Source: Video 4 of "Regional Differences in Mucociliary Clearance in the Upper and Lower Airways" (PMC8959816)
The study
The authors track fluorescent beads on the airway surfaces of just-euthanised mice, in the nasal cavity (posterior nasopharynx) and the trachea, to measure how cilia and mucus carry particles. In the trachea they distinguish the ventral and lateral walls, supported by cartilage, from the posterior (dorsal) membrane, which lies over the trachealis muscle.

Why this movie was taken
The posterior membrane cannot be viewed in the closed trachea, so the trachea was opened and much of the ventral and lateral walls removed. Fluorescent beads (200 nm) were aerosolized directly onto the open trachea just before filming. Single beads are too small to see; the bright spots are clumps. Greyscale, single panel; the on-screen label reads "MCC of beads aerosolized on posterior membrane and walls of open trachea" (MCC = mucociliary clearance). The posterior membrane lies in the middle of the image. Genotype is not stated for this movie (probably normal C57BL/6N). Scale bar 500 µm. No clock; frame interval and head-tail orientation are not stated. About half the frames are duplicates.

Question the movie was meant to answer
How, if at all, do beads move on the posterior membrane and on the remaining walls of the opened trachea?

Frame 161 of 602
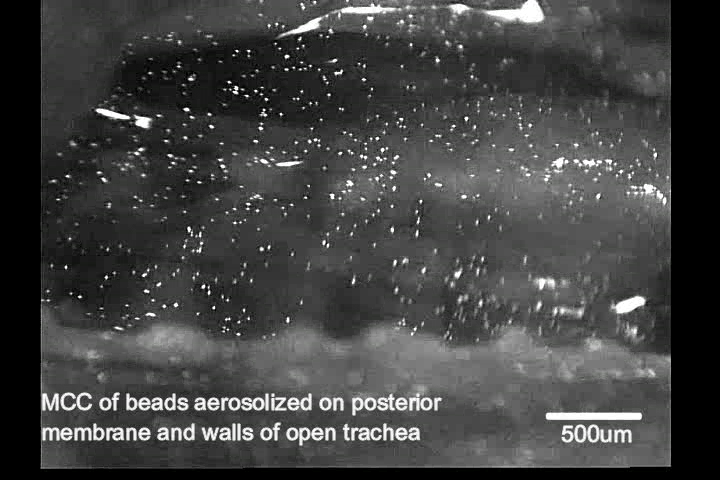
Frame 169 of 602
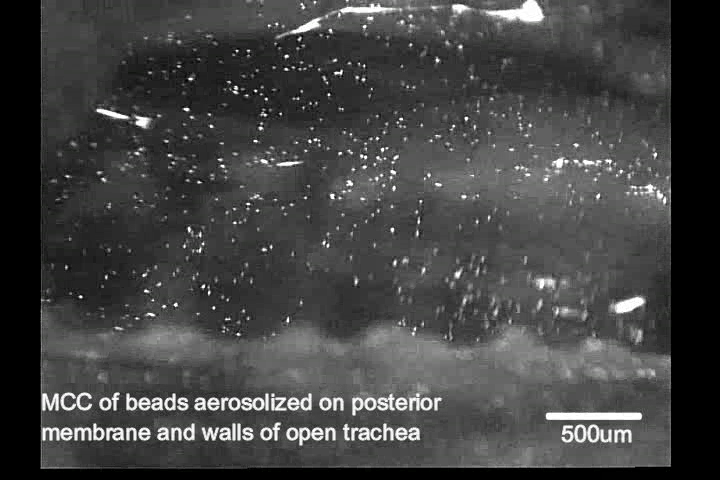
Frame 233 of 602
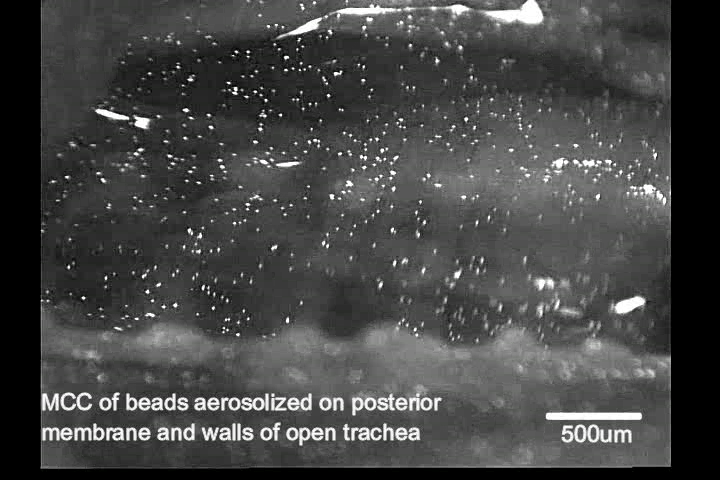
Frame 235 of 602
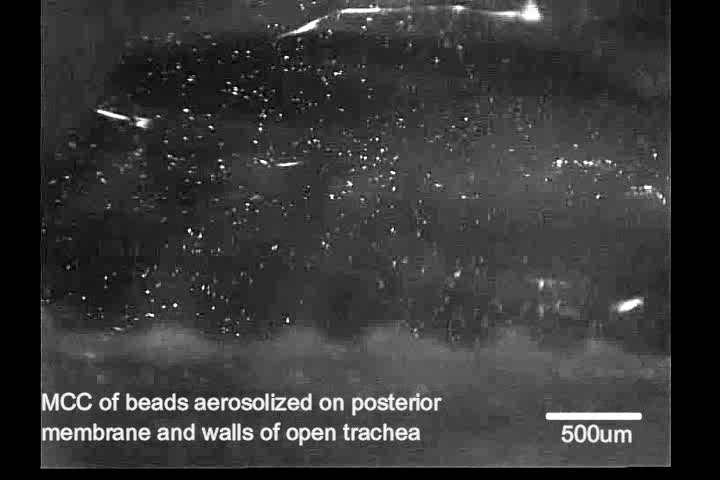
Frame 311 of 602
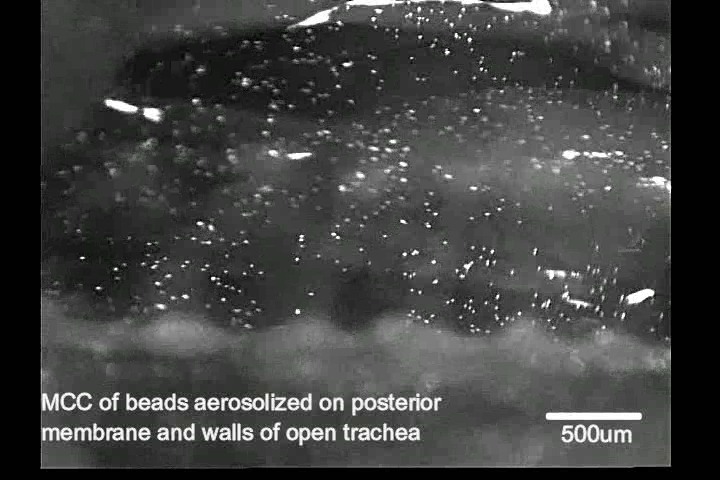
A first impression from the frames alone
Single clumps run backward repeatedly in the same stretch. Seen (tracked in the notes): individual clumps move against the stream by about 80 µm (frames 97-127), 150-180 µm (about 263-313) and 60 µm (517-557) while neighbours tens of µm away go forward or stay fixed. Recurrence in one stretch and the size of the moves argue against placement error. Inference: a long-lived recirculating eddy where ciliary fields of different orientation meet, or where the surface is uneven; a return current in a deeper liquid layer is also possible. The second episode overlaps a jolt of the preparation, so it is the least secure.

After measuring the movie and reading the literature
Beads circle backward beside a mouse windpipe stream
In one short stretch along the edge of the bead stream on one opened mouse windpipe, eight bead runs went against the flow by about 50–140 µm, and some clumps then turned and moved forward again, as they would in a small standing eddy.

On the opened mouse trachea, moving bead clumps gather into one narrow stream along the posterior membrane, carried rightward, while most other beads stay fixed. The first reader saw clumps going the other way at its edge. They do.

What cannot be tested comes first: cilia, relief and depth are not visible, so the cause is open.

After aligning frames on fixed beads, backward lines are continuous in position–time plots. Eight runs between frames 7 and 593 could be re-measured, about 50 to 140 µm long; five lie outside the jolts. In this stretch 9 of 55 moving tracks reverse, against 0 of 26 upstream and 0 of 44 downstream; the upstream comparison alone is borderline (p = 0.052), the downstream one clearer (p = 0.004). One of the reader's three episodes, near frames 97–127, is weak and not counted. The longest should be about 115–130 µm, because the clump then merges with others.

All eight runs lie on the upper side of the forward paths. Three clumps clearly turn and move forward again in the same track. One went back, forward, and very probably back again. Forward below and backward above is what a stream driving an eddy at its margin would give, so I favour a small standing recirculation. No clump was followed round a complete open loop.

A stretched mucus strand pulling clumps back is the best rival. One clump does shuttle slowly forward and quickly back. But a recoil starts fastest, and none of the eight runs did. A return current at another depth stays possible: three reversed spots are 20–29% wider than nearby fixed beads, the other five are not.

In the other movies, the WT mouse stream showed 0 reversals of 62 tracks, the Bpifb1 knockout stream 3 of 258, all dim and short, and the closed tracheal wall 7 of 197, all dim. So this is not a general feature of these movies. A rabbit stream carries a ring about 100 µm across with material passing round its left, lower and right sides; the return arm is unproven.

The paper describes linear, continuous transport and plots rates, not reversals. Swirls of this size are known in human airway cultures (PMC5799192). What seems unreported is the place: beside the posterior-membrane stream of a fresh trachea, in one mouse.

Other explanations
1. Recoil or drag of a tethered mucus strand, about 18%. For: the shuttling clump goes forward slowly and back fast on nearly one line, and the 519–541 clump shifts out and back around one position. Against: a recoil should start fastest, and 0 of 8 runs did; 7 of 8 were fastest in the middle third and 1 at the end.
2. Return current at another depth, about 15%. For: near-coincident lines of the shuttling clump; in 3 of 8 runs the reversed spot is 20–29% wider than nearby fixed beads (143–171, 2.05 vs 1.67 px; 205–305, 1.91 vs 1.48; 519–541, 1.41 vs 1.17). Against: in the other 5 widths agree within 10% (3) or are narrower (2). Width depends on clump size, so the test is weak.
3. Jolts, refocus parallax, about 4%. Jolts up to about 18 px are registered out; five of eight runs lie outside them.
4. Identity swaps, about 3%: continuous kymograph lines; possible only at merges (291–323).
5. Air movement from the humidifier: untestable; it would not reverse clumps tens of µm from forward ones.

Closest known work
PMC5799192 (opened by keyword), the nearest: in human bronchial cultures, circular domains of ciliary beat drive mucus swirls from 10 µm to millimetres, clockwise and anticlockwise, beside linear flows. Same: persistent local circulation of beads on ciliated airway epithelium. Different: culture with cilia mapped. What is left as new: the place, a fixed reversal stretch at the edge of the posterior-membrane stream in a freshly opened mouse trachea.
PMC8008965 (opened by keyword): wild-type mouse trachea explants with coherent bead flow, lost directionality in nNOS knockout; no edge recirculation in the passages read.
PMC8959816 (source, opened): reports linear streams.
PMC7242329 and PMC12779159 (abstracts only): models of beat-direction organisation, and of ciliary density and mixing.
The search covers titles and abstracts only, so an unindexed remark elsewhere is possible.

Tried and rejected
The first low-threshold tracker gave 393 backward tracks, mostly noise along blurred edges; replaced by bright peaks and kymographs. The 37 px run at 261–315 was cut because of the merge. Runs at 95–111 and 451–487 were dropped because re-measurement failed. One tracker run on the other movies returned nothing and was redone; leftward tracks in a check (8 in Video 6, 64 in Video 7) were off the streams or dim. The first ring-angle plot had a wrong centre and was redone. No µm/s, as the frame interval is unknown. The statement that reversed clumps are as sharp as neighbours was by eye and is replaced by widths, which are mixed.

